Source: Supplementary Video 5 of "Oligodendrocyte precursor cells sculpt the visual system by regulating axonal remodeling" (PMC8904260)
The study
The authors use live imaging, removal of OPCs, behavioural tests and calcium imaging in zebrafish larvae to ask whether OPCs have roles other than making myelin. They work in the optic tectum, where retinal ganglion cell (RGC) axons form terminal arbors in a neuropil filled with OPC processes.

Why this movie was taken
It is part of the basic description of RGC arbors and OPC processes in living animals, with no ablation mentioned. It is a 3D computer reconstruction (Imaris surfaces, not raw fluorescence) of part of one RGC axon in a transgenic animal with all OPCs labelled. The colour key is not written out; the single magenta branched structure is taken to be the RGC axon and the many green ones the OPC processes. Single panel, 15 frames; the printed clock runs from 00:00 to 19:22 min:sec, about 83 s per frame. Exact reporters and age are not stated for this clip; no scale bar is shown.

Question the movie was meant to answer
How do the branches of an RGC axon and the surrounding OPC processes move over minutes, and how do they behave relative to each other?

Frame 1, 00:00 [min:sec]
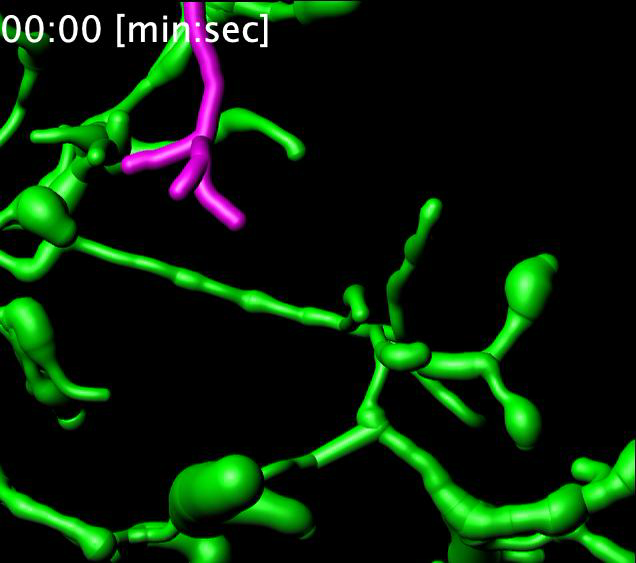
In the optic tectum, a retinal ganglion cell axon ends in a branched arbor that hands visual information to tectal neurons. Other work in larval zebrafish shows that such arbors are built by trial: actin-driven twigs extend and retract over minutes, and those that form stable synapses tend to persist. OPCs share this neuropil. They are known to survey it with motile, branching processes and to receive synaptic input, although many tectal OPCs do not go on to make myelin. The question here is whether the two cell types move independently or respond to each other when they meet.

At the start, the traced axon runs as an unbranched shaft and then splits at one node into three short, blunt twigs. One reaches toward a tangle of OPC processes and may already touch it, though overlap in a projected view does not prove contact; the other two point into space free of OPC processes, which must really be packed with unlabelled neurites. The OPC processes form a much wider mesh, including one long, thin, beaded process bridging two branched regions, and several free ends, some swollen. These twigs and free ends are the likeliest sites of movement, but a single time point cannot show which are growing.

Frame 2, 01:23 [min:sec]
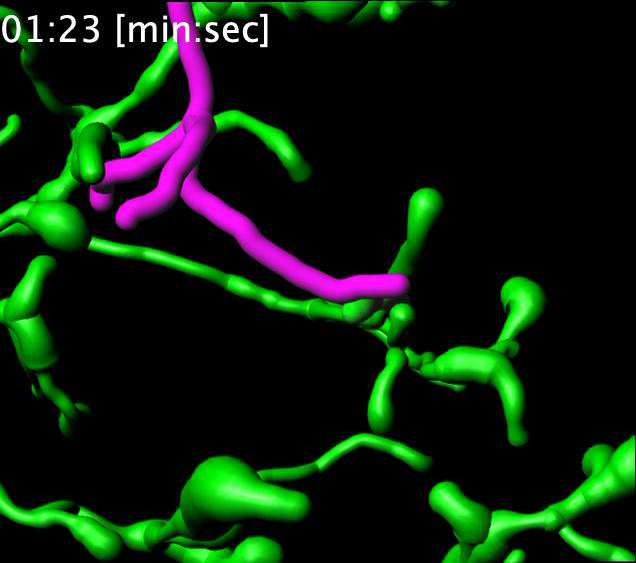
The RGC axon is extending all three twigs, very unequally. The twig that pointed away from the OPC tangle is now several times longer. It runs beside the long beaded OPC process and ends over the OPC branch point at its far end, so this twig no longer points into OPC-free space. Such speed fits actin-driven, filopodium-like exploration, with microtubules and synapses probably following only if the branch lasts. The growth is not a tracing error: in raw fluorescence of what appears to be the same arbor (companion Supplementary Video 4), this long twig is absent at 00:00 and clear at 01:23. The route suggests guidance by the OPC, but both could simply follow the same unlabelled neurites, and contact is unproven.

The OPC network changes more modestly. A thin process beneath the side arm of the branch point is lost. The three-way junction below is drawn as separate free ends, but raw fluorescence stays continuous through it, faintly along one arm, so this is probably a tracing gap and not retraction. The long beaded process persists, so OPC remodelling is local.

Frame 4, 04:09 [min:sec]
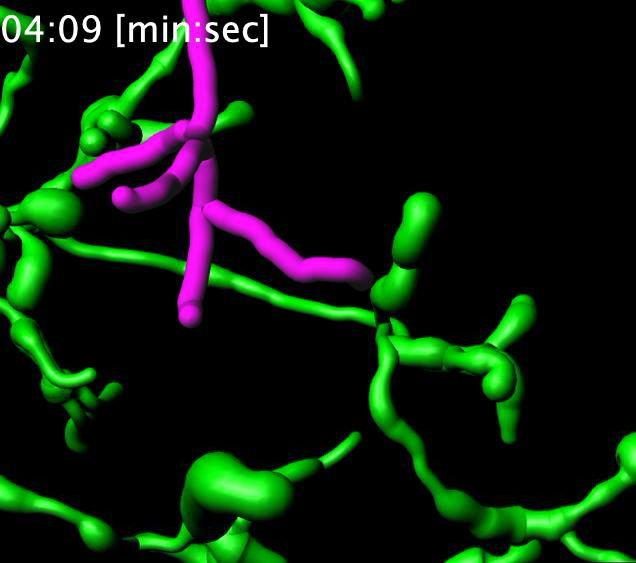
The RGC axon is adding one branch while trimming another. A new side branch has grown from near the base of the long twig within a single 83 s step, probably an actin-driven filopodium. It crosses the long OPC process in this view, so if their depths match, that process is neither a barrier nor a track for it. The long twig held its tip at the OPC branch point, then drew back slightly; this contact, if real, did not stop it retracting.

The OPCs also extend and retract at once. The process beside the axon's node shortens steadily to a stub, while another farther up the shaft lengthens.

The three-way OPC junction, by contrast, probably stays intact. It is drawn whole at 02:46 and with one arm free at 04:09, but raw fluorescence of the same field keeps that arm joined, if faintly, and the other arm continuous. The arms could belong to one OPC or to neighbours that touch; cell identity is not resolved.

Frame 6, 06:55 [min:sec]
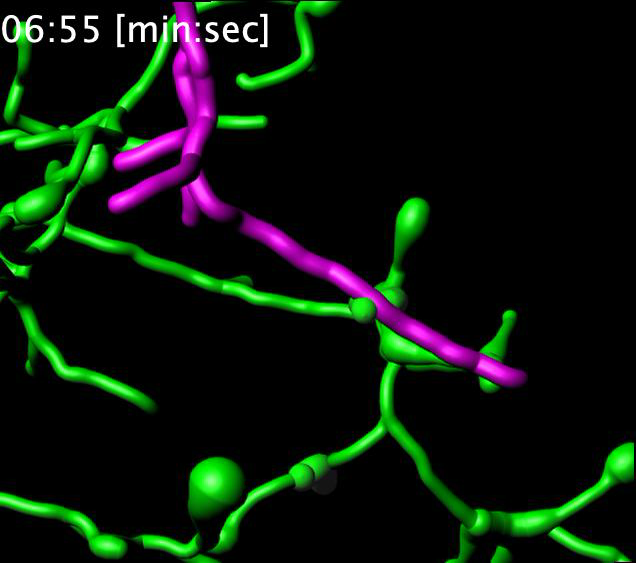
The RGC axon is now concentrating its growth in one branch. The long twig first regains its position over the OPC branch point, then advances well past it in the last 83 s, running over the OPC's side arm to near its end. This OPC site therefore neither stops the twig nor holds it there. The twig may be following the arm, but unlabelled neurites could provide the same path, and contact is still unproven.

The newer side branch, after briefly extending across the long OPC process, collapses to a stub over that same final step. Its life of minutes fits an exploratory filopodium that was never stabilised; most new retinal-axon branches retract within about 10 min in other work (PMC5563073). Competition for membrane or cytoskeletal supply could link this loss to its sibling's growth, but that is a guess.

Among the OPCs, one free process below the tangle lengthens steadily, and the stub beside the axon's node regrows slightly. The three-way junction is drawn with one arm free at 05:32 and both joined at 06:55, but raw fluorescence shows both arms joined at both times, so this site is more stable than the tracing suggests.

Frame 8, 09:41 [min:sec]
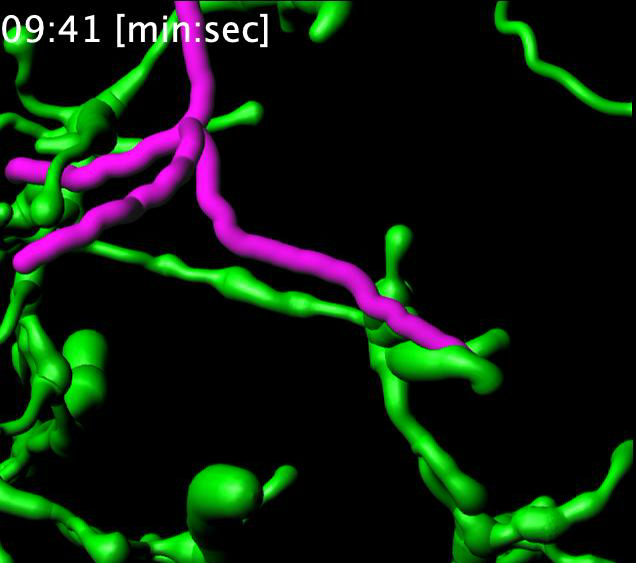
The RGC axon is drawing back its longest probe while lengthening others. The long twig advances until 08:18, passing behind the OPC side arm and emerging beyond it. A rotation of that time point (companion Supplementary Video 6) keeps twig and arm together from every angle, so they are closely apposed in depth too, though membrane contact is unproven. By 09:41 the twig no longer emerges, so it has withdrawn at least to that arm. In the same step, the two twigs on the tangle side grow to more than twice their 06:55 length and overlap the tangle in this view. That overlap need not mean entry: at 08:18 the twig there projected well in front of the main tangle. Actin-driven sprouting with resources moved between branches is possible, but the upper twig was missing at 08:18, so uneven tracing may exaggerate its jump. The newer side branch is gone, completing its collapse.

The OPCs also retract. One arm of the three-way junction separates by 08:18 and its free end then draws farther back; raw fluorescence shows the same, so this retraction is real. The free process below the tangle is lost by 09:41. The long bridging process persists as the twig beside it withdraws.

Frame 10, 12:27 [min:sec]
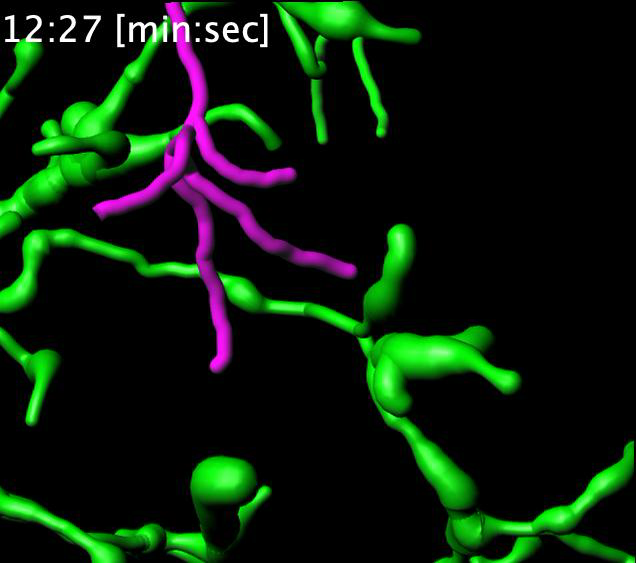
The RGC axon is redistributing growth again, shortening its twigs on the tangle side and sprouting elsewhere. By 11:04 the long twig has pulled back short of the OPC branch point, where its tip then holds, while both tangle-side twigs shorten; one is gone by 12:27. Meanwhile a branch crosses the long OPC process near the collapsed side branch's old route and keeps lengthening. That site may have stayed primed to regrow, although re-emergence at the same site was rarely seen in other retinal axons (PMC5563073), so a new branch nearby is as likely. A short twig on the shaft lasts one time point, and another sprouts from the node. This turnover fits actin-driven trial branching, though tracing gaps could mimic some losses.

The OPC branch point and side arm outlast the twig's withdrawal, so their persistence does not require the twig over them. Elsewhere OPCs remodel: the process beside the node lengthens and curves, thin processes appear farther up, and those below the tangle are largely lost. The long bridge survives but is thinning: in raw fluorescence its link to the branch point has lost about half its brightness above background since 09:41, while the neighbouring OPC stem has not dimmed. Its tangle end is drawn bent away, apparently detached.

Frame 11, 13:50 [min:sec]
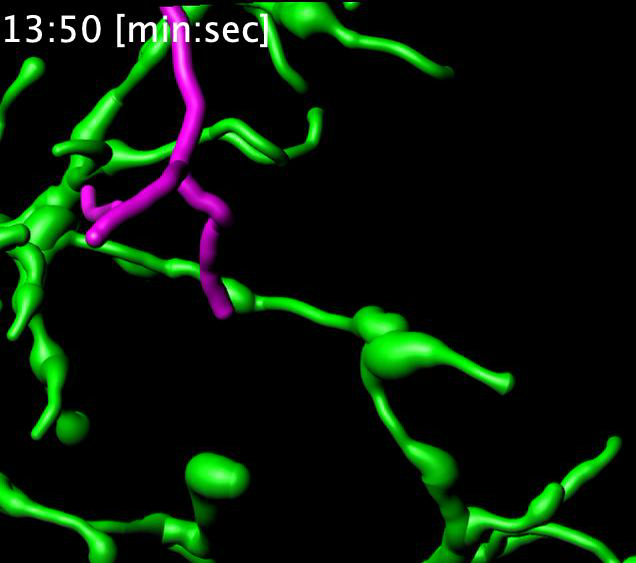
The RGC axon is in a strongly retracting phase, keeping only part of what it tried. The long twig, its most extended branch for much of the movie, is gone beyond at most a short, kinked base, and raw fluorescence confirms the loss, leaving a bright bead at the base where withdrawn cytoplasm may have gathered. The newer twig from the node has also disappeared, though that could partly reflect tracing. The branch crossing the long OPC process has shortened until its tip lies just past that process. Rapid actin disassembly in unstabilised twigs would fit. The twig facing the tangle instead lengthens slightly and sprouts a hooked side twig, so this is not wholesale withdrawal.

OPCs remodel alongside it. The process beside the node extends further and hooks upward, processes return below the tangle, and the branch point loses short projections but keeps its side arm. The long OPC bridge is still drawn whole and again joined to the tangle, but in raw fluorescence its thin link to the branch point has faded to background. The bridge is therefore probably parting in the same minutes as the neighbouring axon twig withdraws. The two losses coincide, but nothing here shows that either causes the other.

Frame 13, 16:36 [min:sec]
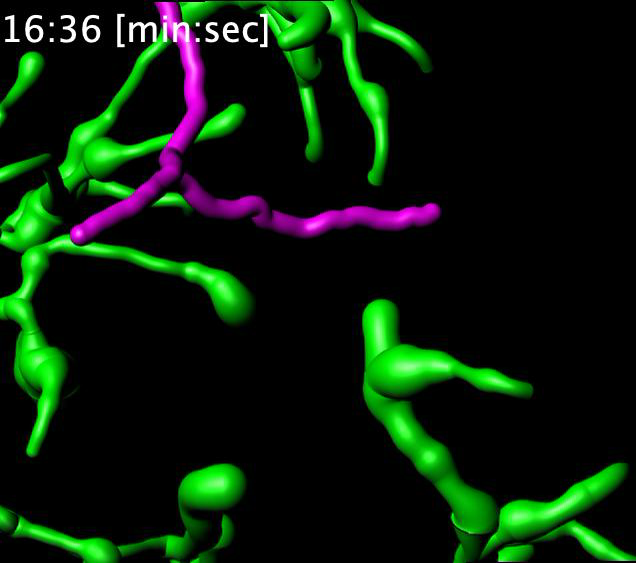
The long OPC bridge, after fading for several minutes, has come apart. Its thin middle span is lost from the reconstruction by 15:13, leaving a swollen end on the tangle side and a thick stub at the branch point, and the gap is still there at 16:36. Two retracting ends that gather up membrane and cytoplasm would look like this. Raw fluorescence is also at background level across the gap, so a strand merely lost in tracing is unlikely. Perhaps the bridge was always two neighbouring OPCs' processes meeting, since OPCs elsewhere pull back after touching each other (PMC4181976), but cell identity is not resolved.

The RGC axon branch over that swelling is still present at 15:13, then disappears by 16:36. A sibling from its base grows nearly threefold, through space without traced OPC processes, so this extension needs no OPC track. The side twig over the tangle lengthens, then vanishes; its neighbour stays.

The OPC process beside the node first straightens, then shortens to a bulb, while others farther up the shaft lengthen.

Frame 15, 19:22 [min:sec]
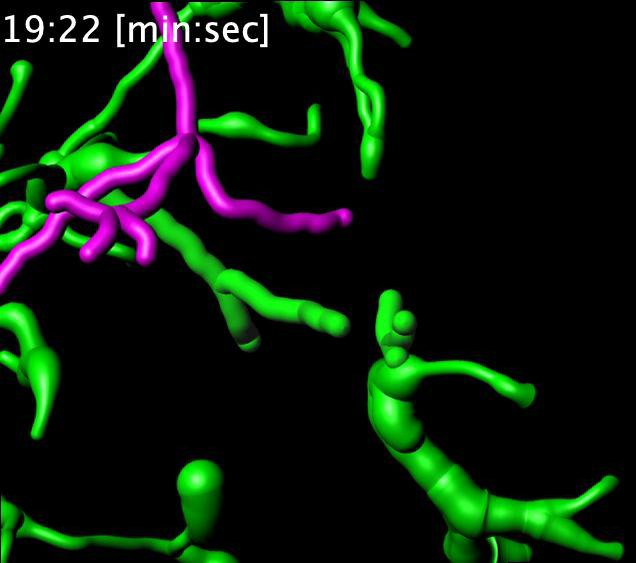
The RGC axon is re-sprouting on the tangle side while giving up ground elsewhere. Its long branch shortens in both steps, as the tangle-facing twig first lengthens, then, within 83 s, is joined by a second, far-reaching branch and carries several short tips. Such a burst fits rapid actin-driven sprouting, but raw fluorescence shows no matching long extension on that side, so the far branch may be very dim, run mostly in depth, or be over-traced. Overlap with the tangle in this view does not show that the twigs enter it.

The OPCs are also re-extending. The swollen end of the broken bridge sprouts two thin prongs by 17:59; by 19:22 it is forked, with one arm almost reaching the opposite stub, itself now bearing short projections. I read that swelling as a retraction bulb, but it evidently can regrow. The ends have not visibly rejoined. The process beside the node lengthens severalfold and hooks, while one farther up the shaft is lost.

Over 19 minutes, the axon's shaft and node persist while peripheral branches of both cells turn over within minutes. Their movements show no consistent coupling, although the bridge thinned as its neighbouring twig withdrew, and this single reconstruction cannot exclude brief contact signalling.

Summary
In the larval tectum, the RGC axon keeps a stable shaft and node while testing space with short-lived branches, among OPC processes that also remodel. Three blunt twigs are present at 00:00. One extends beside a long OPC process by 01:23, a side branch crosses that process by 04:09, and the long twig advances past the OPC branch point by 06:55, lying against the OPC side arm at 08:18. By 09:41 growth has moved to twigs on the tangle side, and by 13:50 the long twig is largely lost. A new long branch has extended by 16:36, then shortens as the tangle-side twigs are drawn expanding by 19:22. Raw fluorescence of what appears to be the same arbor (companion Supplementary Video 4) confirms the main branch changes, but not the last long tangle-side branch.

OPC free ends lengthen, shorten and swell throughout. Their long bridging process thins from about 09:41, its link fades to background in raw fluorescence by 13:50 and is missing from the tracing by 15:13, and its tangle-side end has regrown into a fork by 19:22. The early breaks at the three-way junction are probably tracing gaps; one arm truly retracts from 08:18. Actin-driven exploration, with only some branches stabilised, would explain these speeds, but actin and synapses were not imaged.

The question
The movie answers this partly. It shows clearly that both cell types remodel within minutes: peripheral RGC branches come and go while the shaft persists (00:00, 09:41, 13:50, 19:22), and OPC processes extend, retract and break.

How they behave relative to each other is less clear. The axon runs alongside, crosses and overlaps OPC processes (04:09, 08:18) without consistently stopping, following or withdrawing. At 08:18 a rotated view (companion Supplementary Video 6) supports close apposition of the long twig with the OPC side arm, but places the tangle-side twig well in front of the tangle, so overlap alone is a poor guide to contact. The bridge thins in the same minutes as the neighbouring twig withdraws (09:41 to 13:50), whereas the branch point and side arm persist, and a later axon branch grows through space without traced OPC processes (16:36, 19:22). The two cells are thus not always coupled, but local, brief signalling is not excluded, and one axon without ablation cannot test whether OPCs influence it.

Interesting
First, the OPC bridge fades as the neighbouring RGC twig retracts, breaks, and a swollen end later forks toward the opposite stub (09:41 to 19:22). It may have been two OPCs meeting, separating and searching again, or a process that lost support as the twig left. I am fairly sure of the break, because raw fluorescence shows it too, but unsure about cell identity and cause. Labelling neighbouring OPCs differently, and removing single twigs, would test this.

Second, an RGC branch crosses the bridge, collapses, and a branch then reappears near its old route (04:09, 06:55, 12:27). Retained cytoskeletal or synaptic material might prime the site. My confidence is low, because regrowth at the same site was rarely seen in other retinal axons (PMC5563073) and chance could explain it. Imaging actin and a presynaptic marker, and comparing regrowth with random sites, would test it.

Third, sibling RGC branches sometimes change in opposite directions (06:55, 13:50, 19:22), which might reflect competition for shared supplies. My confidence is low, since independent turnover would also produce such pairs. Length correlations across many arbors, and laser removal of single branches, would test it.

